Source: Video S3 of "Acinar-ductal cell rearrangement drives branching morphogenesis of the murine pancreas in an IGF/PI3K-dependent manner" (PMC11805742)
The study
The authors culture pancreatic buds from E12.5 mouse embryos on glass, film them live and perturb them to ask how acinar and ductal cells rearrange as the organ branches.

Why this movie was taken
To follow the actin cytoskeleton in living tissue. It should be the untreated explant; companion movies show explants given the ROCK inhibitor Y-27632. R26-mTmG explants were cultured for 48 h, with siR-actin added 24 h before filming and washed out 1 h before. Red is membrane Tomato, which the paper uses to mark epithelial cells; green is siR-actin, an F-actin probe. The first frame is a red and green merge and the last is green only, so part of the sequence may be shown again in one channel. Confocal, 20x water objective, stacks of 5 slices 6 µm apart, every 15 min for 15 h. No clock or scale bar is visible in the two frames. The authors' arrows may appear.

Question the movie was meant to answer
Where is F-actin in the epithelium, and does its distribution change if the tissue outline changes shape?

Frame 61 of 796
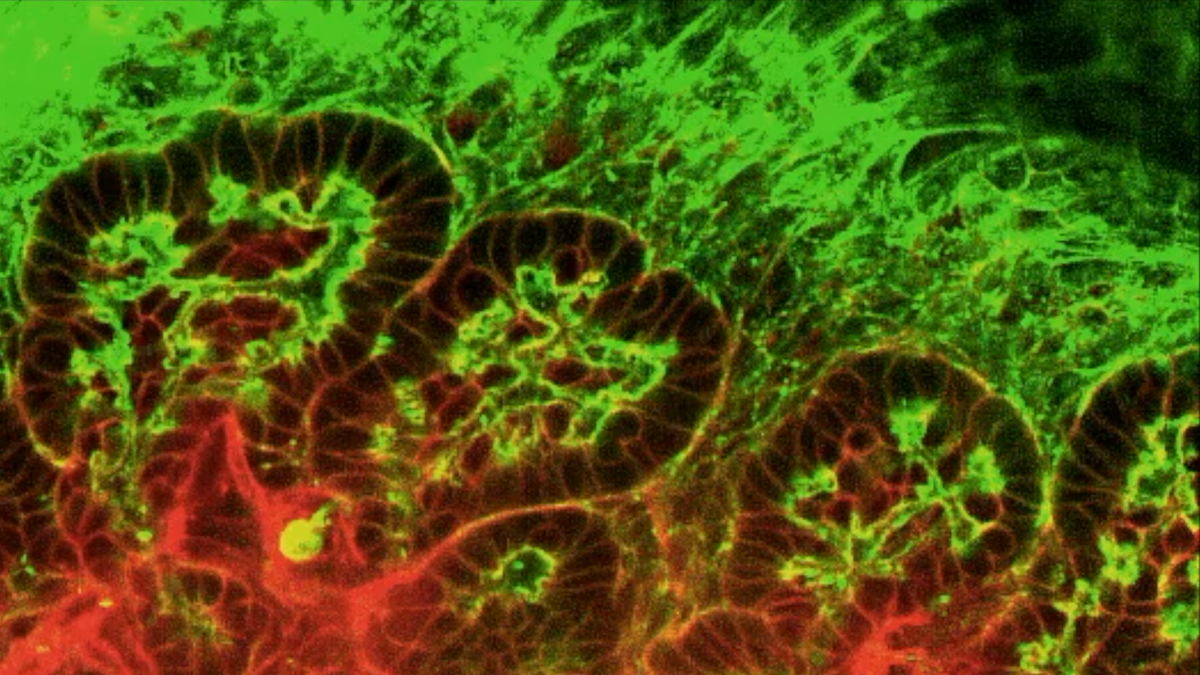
The explant is a branching pancreatic epithelium embedded in mesenchyme, and each rounded lobe is a bud tip where, at this stage, progenitors are known to be becoming acinar while ductal cells line the interior. Membrane Tomato outlines tall outer cells standing side by side, their bases facing the mesenchyme and their apices pointing inward. The epithelium is already polarised: siR-actin is strongest deep inside each lobe, in branched, interconnected tracts and one small ring, which fits apical actin cortex and junctional belts around narrow lumens. Lateral membranes carry little F-actin, while a thin actin line follows the basal outline. That rim could belong to the epithelial cells' basal cortex or to mesenchymal cells pressed against them; this resolution cannot separate the two.

Outside, mesenchymal cells hold dense actin bundles, probably stress fibres in cells spreading on the glass. Their signal and the apical signal both reach the display maximum, so which tissue holds more actin per filament bundle cannot be ranked. A few rounded cells within the lobes may be preparing to divide.

Actomyosin at the apical surface could narrow cell apices, while basal tension could smooth or indent the outline. Clefts already separate neighbouring lobes, with actin along their walls. The test is whether actin changes there before, with or after a change in shape; one frame cannot show this.

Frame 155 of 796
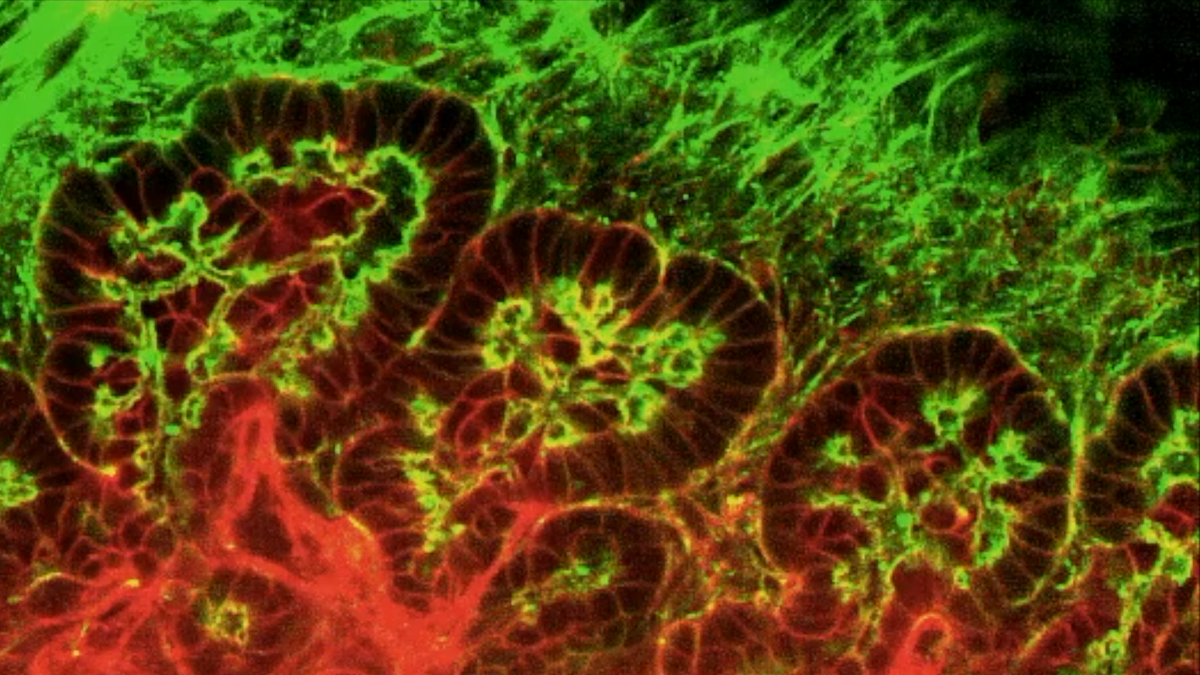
The epithelium is folding inward at a spot that is gaining basal F-actin. In the second lobe, the shallow basal notch marked by the authors' arrow deepens, then narrows into a slit between two cell groups, without dividing the lobe. At first siR-actin in the notch only matches the neighbouring basal rim. Within about 45 min it is roughly 1.4 times the rim, and by 2 to 3 h up to 1.9 times, forming a wedge that runs down the slit. The actin therefore builds up as the slit forms, although the first shallow bend came earlier. Local basal contraction could pull the notch in, but crowded mesenchymal processes or two basal rims pressed together could also brighten it; siR-actin does not report tension. The largest lobe pushes outward, and its outer shoulder becomes stepped.

Inside that lobe, the thick actin tract resolves into a curved, dark lumen with a bright apical rim. Probably the lumen is opening through fluid entry or cell rearrangement, though tissue shifting through the focal plane may contribute. Cells round up near this lumen and are later gone from those positions, consistent with apical mitosis, but no division is resolved.

Mesenchymal bundles thin out beside the lobes; real remodelling and siR-actin loss after washout cannot be separated.

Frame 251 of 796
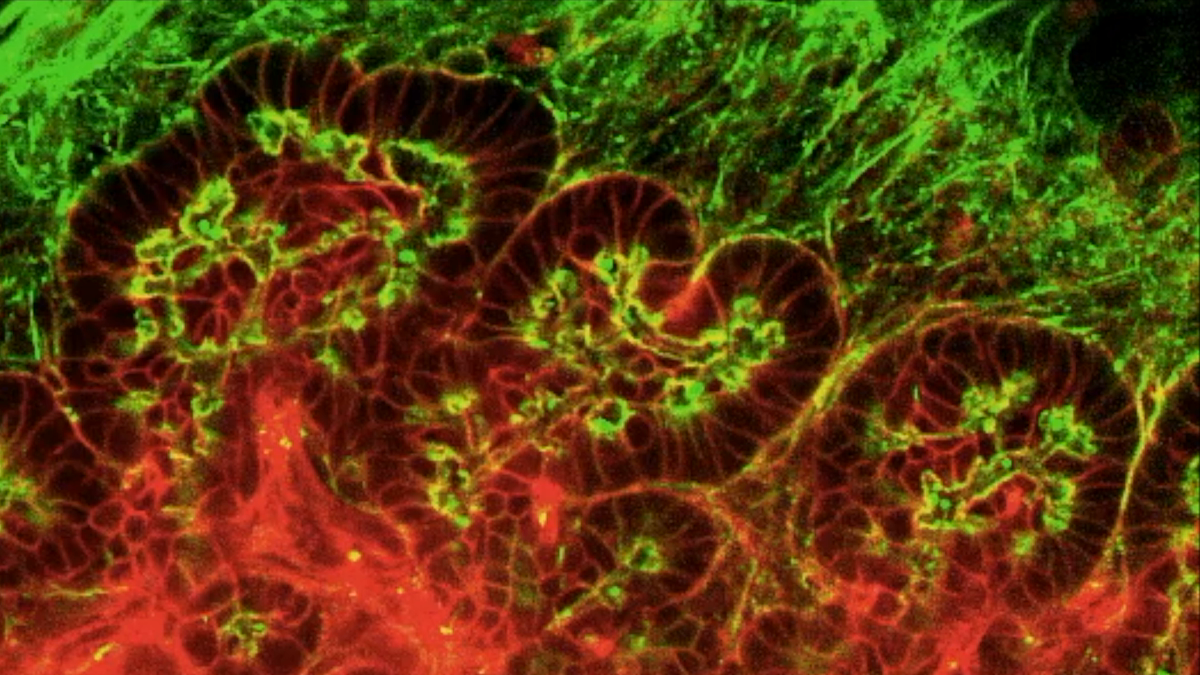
The second lobe is splitting its tip: the basal notch deepens steadily into a cleft, leaving two rounded buds joined at their base. F-actin first fills the slit as a Y-shaped wedge, about twice as bright as the neighbouring basal rim, while the slit lengthens. As the cleft opens, the wedge thins to a line along the newer bud's wall, closer to the rim in brightness. Actin is thus most concentrated early in the deepening, which fits local basal contraction or mesenchyme packed into the slit; growth or rearrangement of cells on either side could still drive the fold.

Each bud's tall cells fan around its own cluster of apical F-actin, while an actin-lined tract runs beneath the cleft, so the outer surface is dividing while the interior probably stays connected. The cleft wall becomes rich in Tomato midway, then resolves into wedge-shaped cells whose narrow basal ends meet the cleft floor and whose broad apices face the tract. Obliquely cut membrane adds to this brightness. These could be interior, perhaps ductal, cells reaching the cleft, but no ductal marker is present.

The lumen in the newer bud opens, then appears as small actin rings; the largest lobe's lumen narrows too, arguing against steady inflation, though focal drift could contribute. That lobe also gains a shallow notch at its crest. Rounded cells appear briefly near apical surfaces, again consistent with mitosis.

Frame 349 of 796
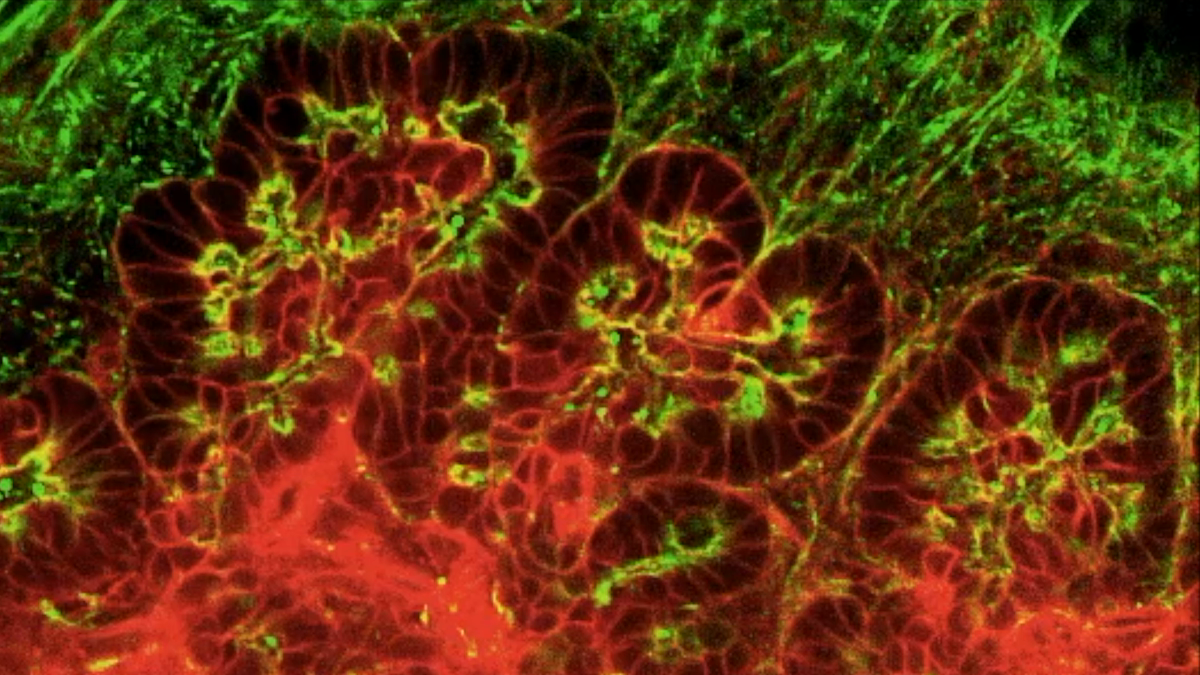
The largest lobe is folding at two places, with different fates. Its outer shoulder flattens, then late in the interval bends inward to a step separating an upper and a side bulge. Thin Tomato-outlined basal surfaces meet there with no conspicuous F-actin cable before or during the bend, so strong local basal contraction gains no support, though weak tension could go undetected. F-actin stays concentrated at the apices, whose clusters already lie behind each bulge. A cell rounds up near this shoulder before the step sharpens; division may help rearrange neighbours, but one cell cannot show cause.

The crest notch deepens early into a narrow, actin-lined fold. A rounded cell with an actin rim then sits in its mouth, probably a mesenchymal cell or one leaving the epithelium, and disappears. The notch afterwards flattens and is only starting to dip again at the end, so a basal fold can reverse.

In the second lobe, the cleft narrows as the buds press together without clearly deepening, and an actin-lined tract still passes below it. Rounded cells again come and go in both buds, probably dividing.

The small lower bud's apical actin changes from a compact cluster to an elongated tract with a ring, suggesting lumen extension or a changing optical section.

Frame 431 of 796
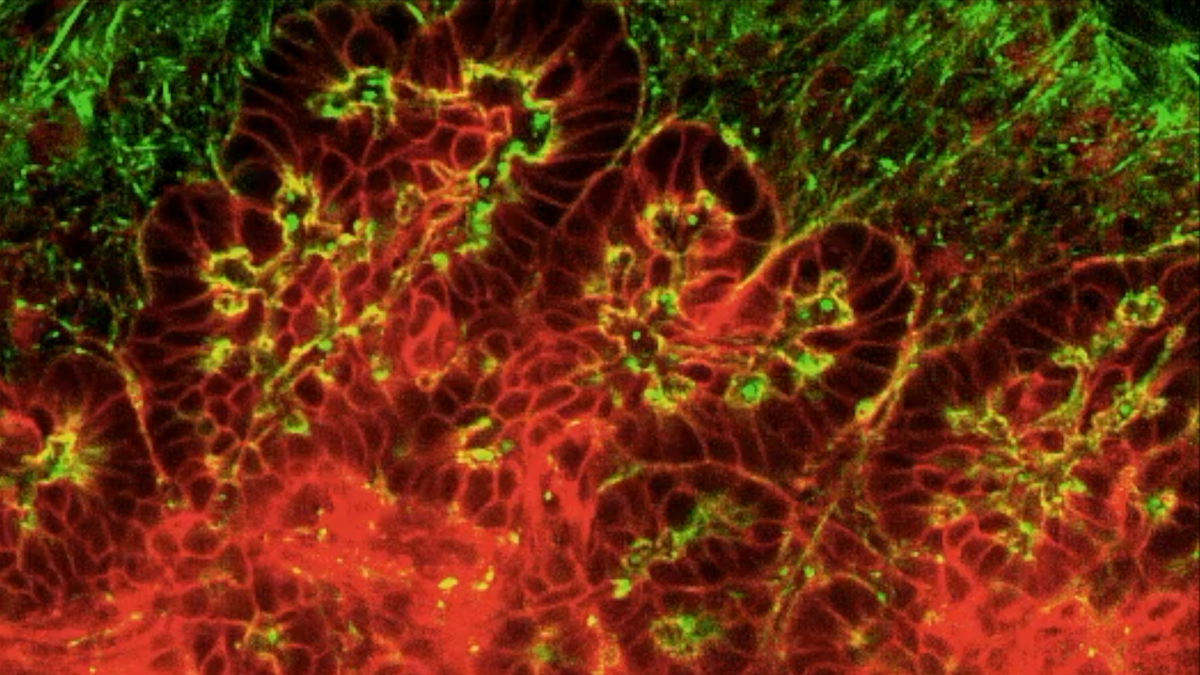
The epithelium is remodelling its lumens while existing folds sharpen. In the two buds of the second lobe, compact apical F-actin clusters open into small dark spaces with actin rims, and the largest lobe's curved lumen widens midway, then draws out into a narrow tract reaching inward. These changes fit microlumens opening and joining, probably through fluid entry and junction rearrangement, though drift through focus could contribute. Actin-rich specks inside are probably shed apical material.

The largest lobe moves outward beyond the field; its shoulder step persists as a cleft without a thick actin cable. Its crest notch sharpens again midway, and this time a V-shaped basal actin wedge appears in it, brighter than the neighbouring rim. The second lobe's cleft also keeps a clear actin line along its length. Local contraction or mesenchyme wedged into the notch could account for either. The lobe at the far edge broadens and flattens, and its apical network stretches into tracts toward the new outline, so apical actin follows the changing shape.

A Tomato-rich, rounded structure emerges near the core, perhaps a vessel or a cell cluster entering focus. The lower bud's tract becomes patchy, weakening the case for steady lumen extension.

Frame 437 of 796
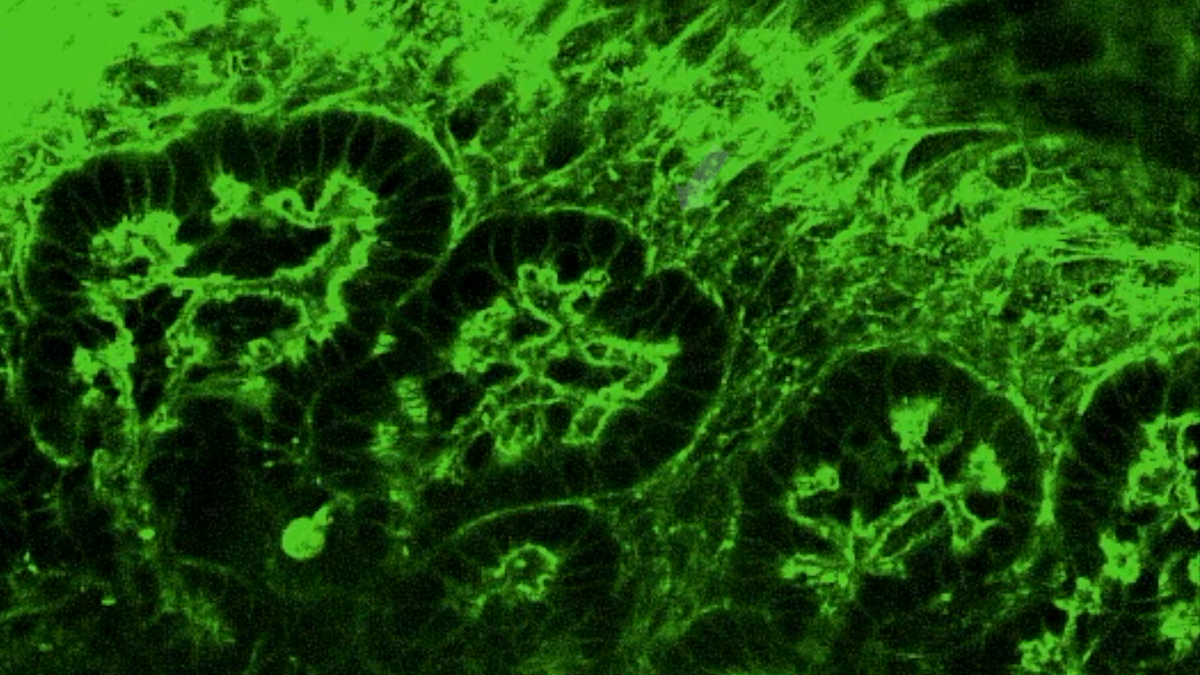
The tissue does not change abruptly here: the merged sequence ends and an early state returns with siR-actin alone. The second lobe is a single tip again, with only the shallow notch that later became the cleft.

Without Tomato, F-actin shows each lobe's polarity clearly. Thick, branching apical tracts join into a network, probably the cortex and junctional belts of connected narrow lumens. Lateral borders are faint, and a thin, nearly continuous rim follows the basal side. That rim is no brighter in the notch than beside it, so shallow bending had already begun with no strong local actin build-up. Mesenchymal cells still contribute to the rim's ambiguity.

The largest lobe's actin tracts enclose dark areas, but without membranes, lumens and actin-poor cell bodies are hard to tell apart. A round, actin-rich cell with a short tail lies near the core, possibly a migrating or dying cell. The mesenchyme is brighter than in the last merged image because this is an earlier time, before most of its siR-actin signal was lost.

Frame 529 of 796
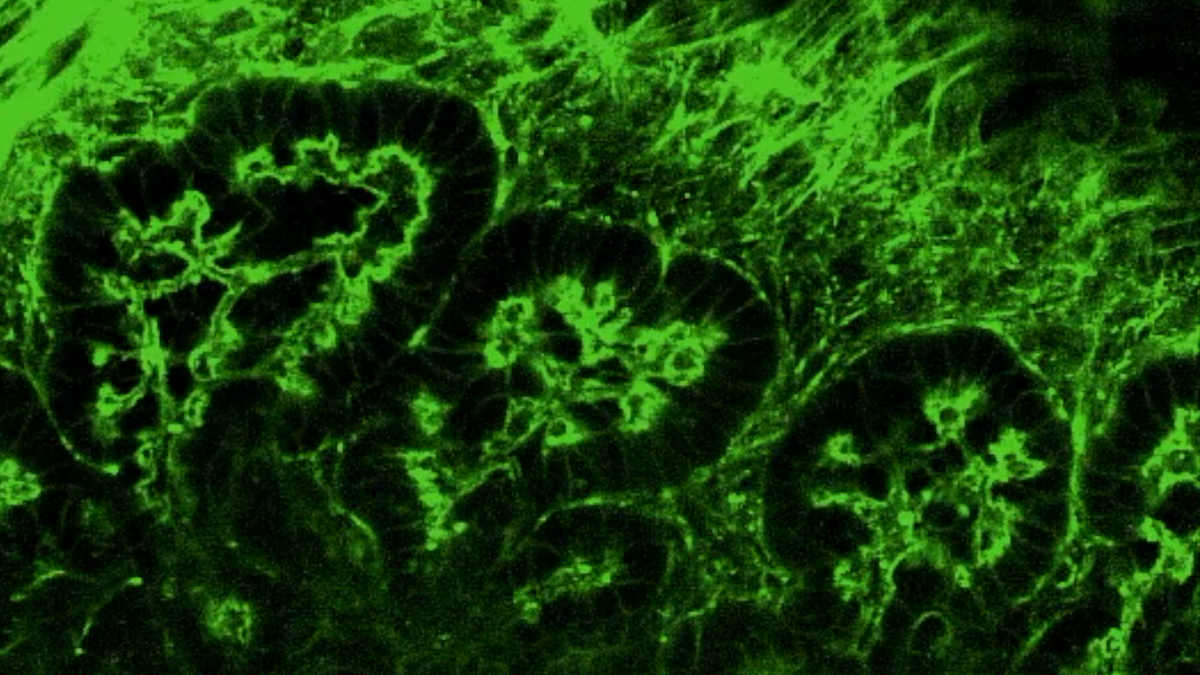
The epithelium folds its basal surface where F-actin is accumulating, while its apical network is remodelled inside; this replays the early merged sequence, so it is not independent evidence. In the second lobe, the arrowed notch deepens, then narrows to a slit. Actin in the notch starts no brighter than the neighbouring basal rim, rises within about 45 min, and becomes a Y-shaped wedge that is up to 1.9 times the rim and still present at the end. The build-up therefore accompanies the formation of the slit; it follows the first shallow bend. Local contraction, two basal rims pressed together, or a mesenchymal cell wedged in could each produce it.

Beneath the slit, the apical tracts break into small rings and clusters, probably microlumens seen as cells rearrange. In the largest lobe, the thick tract separates into two facing, scalloped rims, fitting a narrow lumen opening between apical surfaces. The darker pocket they enclose shows faint borders in places and may be cell bodies. This lobe's outer shoulder also becomes stepped.

The round actin-rich cell near the core loses its tail, shrinks and disappears, either dying or leaving focus.

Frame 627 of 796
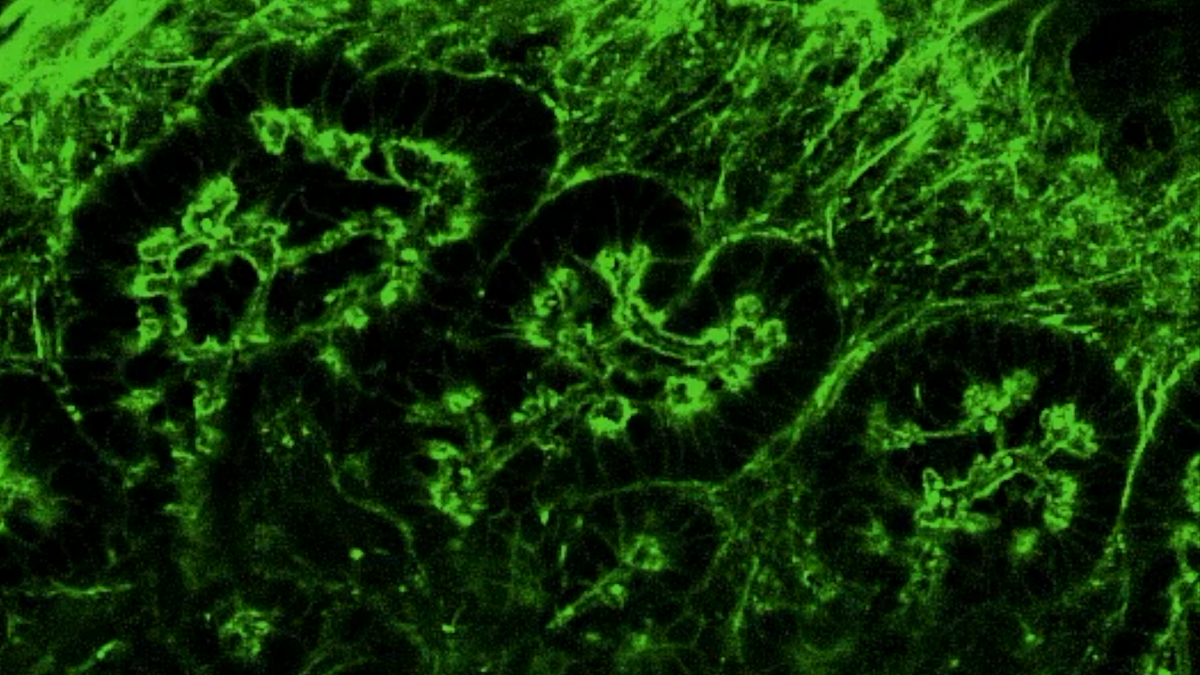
The second lobe is folding in two, and its apical network bends with the basal surface. This replays the earlier splitting, so it is not independent evidence. The slit opens into a cleft that deepens steadily, while the apical tracts beneath it rearrange from a broad cluster into a curved, double-lined tract joining the two buds. The paired lines fit facing apical surfaces across a narrow lumen, supporting interior continuity. The cleft floor now lies close to that tract, so cells there may be shorter, or tilted out of the plane.

Basal F-actin is concentrated before the fold is deep: a Y-shaped wedge, about twice as bright as the neighbouring rim, fills the slit early, its arms running into mesenchymal fibres. As the cleft opens, the actin thins to a line along the newer bud's wall and comes closer to the rim in brightness. That timing is compatible with contraction helping the slit deepen, but invading mesenchyme could give the same signal, and filaments alone do not show tension.

In the largest lobe, the outer step softens while a shallow crest notch appears, so not every indentation progresses. Its broad dark space narrows while a smaller actin-rimmed one becomes clearer, suggesting lumen remodelling, though focal drift could contribute.

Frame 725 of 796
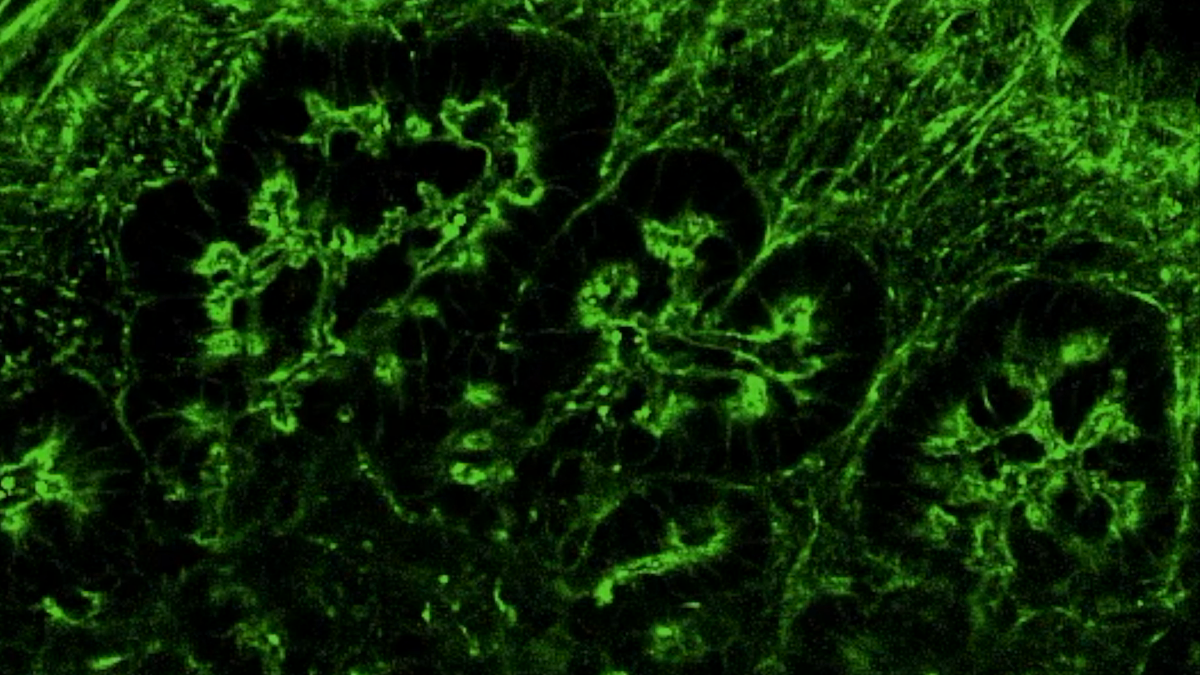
The largest lobe is starting a second fold, and its apical network seems already arranged for it. Apical F-actin clusters lie behind the future upper and side bulges from the outset, while the shoulder between them flattens and only late bends inward. Speckled mesenchymal actin fills the new recess without a consistent epithelial cable along it. Cells organised around separate apical foci could therefore set where the surface folds. However, this shoulder carried an earlier step that softened, so the clusters may instead be left over from that bend; mesenchymal pressure or weak basal tension also remains possible. This replays the earlier sequence, so it is not independent evidence.

In the second lobe, the cleft narrows to an actin line continuous with fibres fanning into the mesenchyme, making a mesenchymal contribution to that line more likely. Below it, the curved paired tract straightens but still links the buds, suggesting shared lumen continuity.

The far-edge lobe's tracts become a star-shaped network as it broadens, and the lower bud's cluster elongates. Both fit lumen remodelling, with changing focus the main alternative.

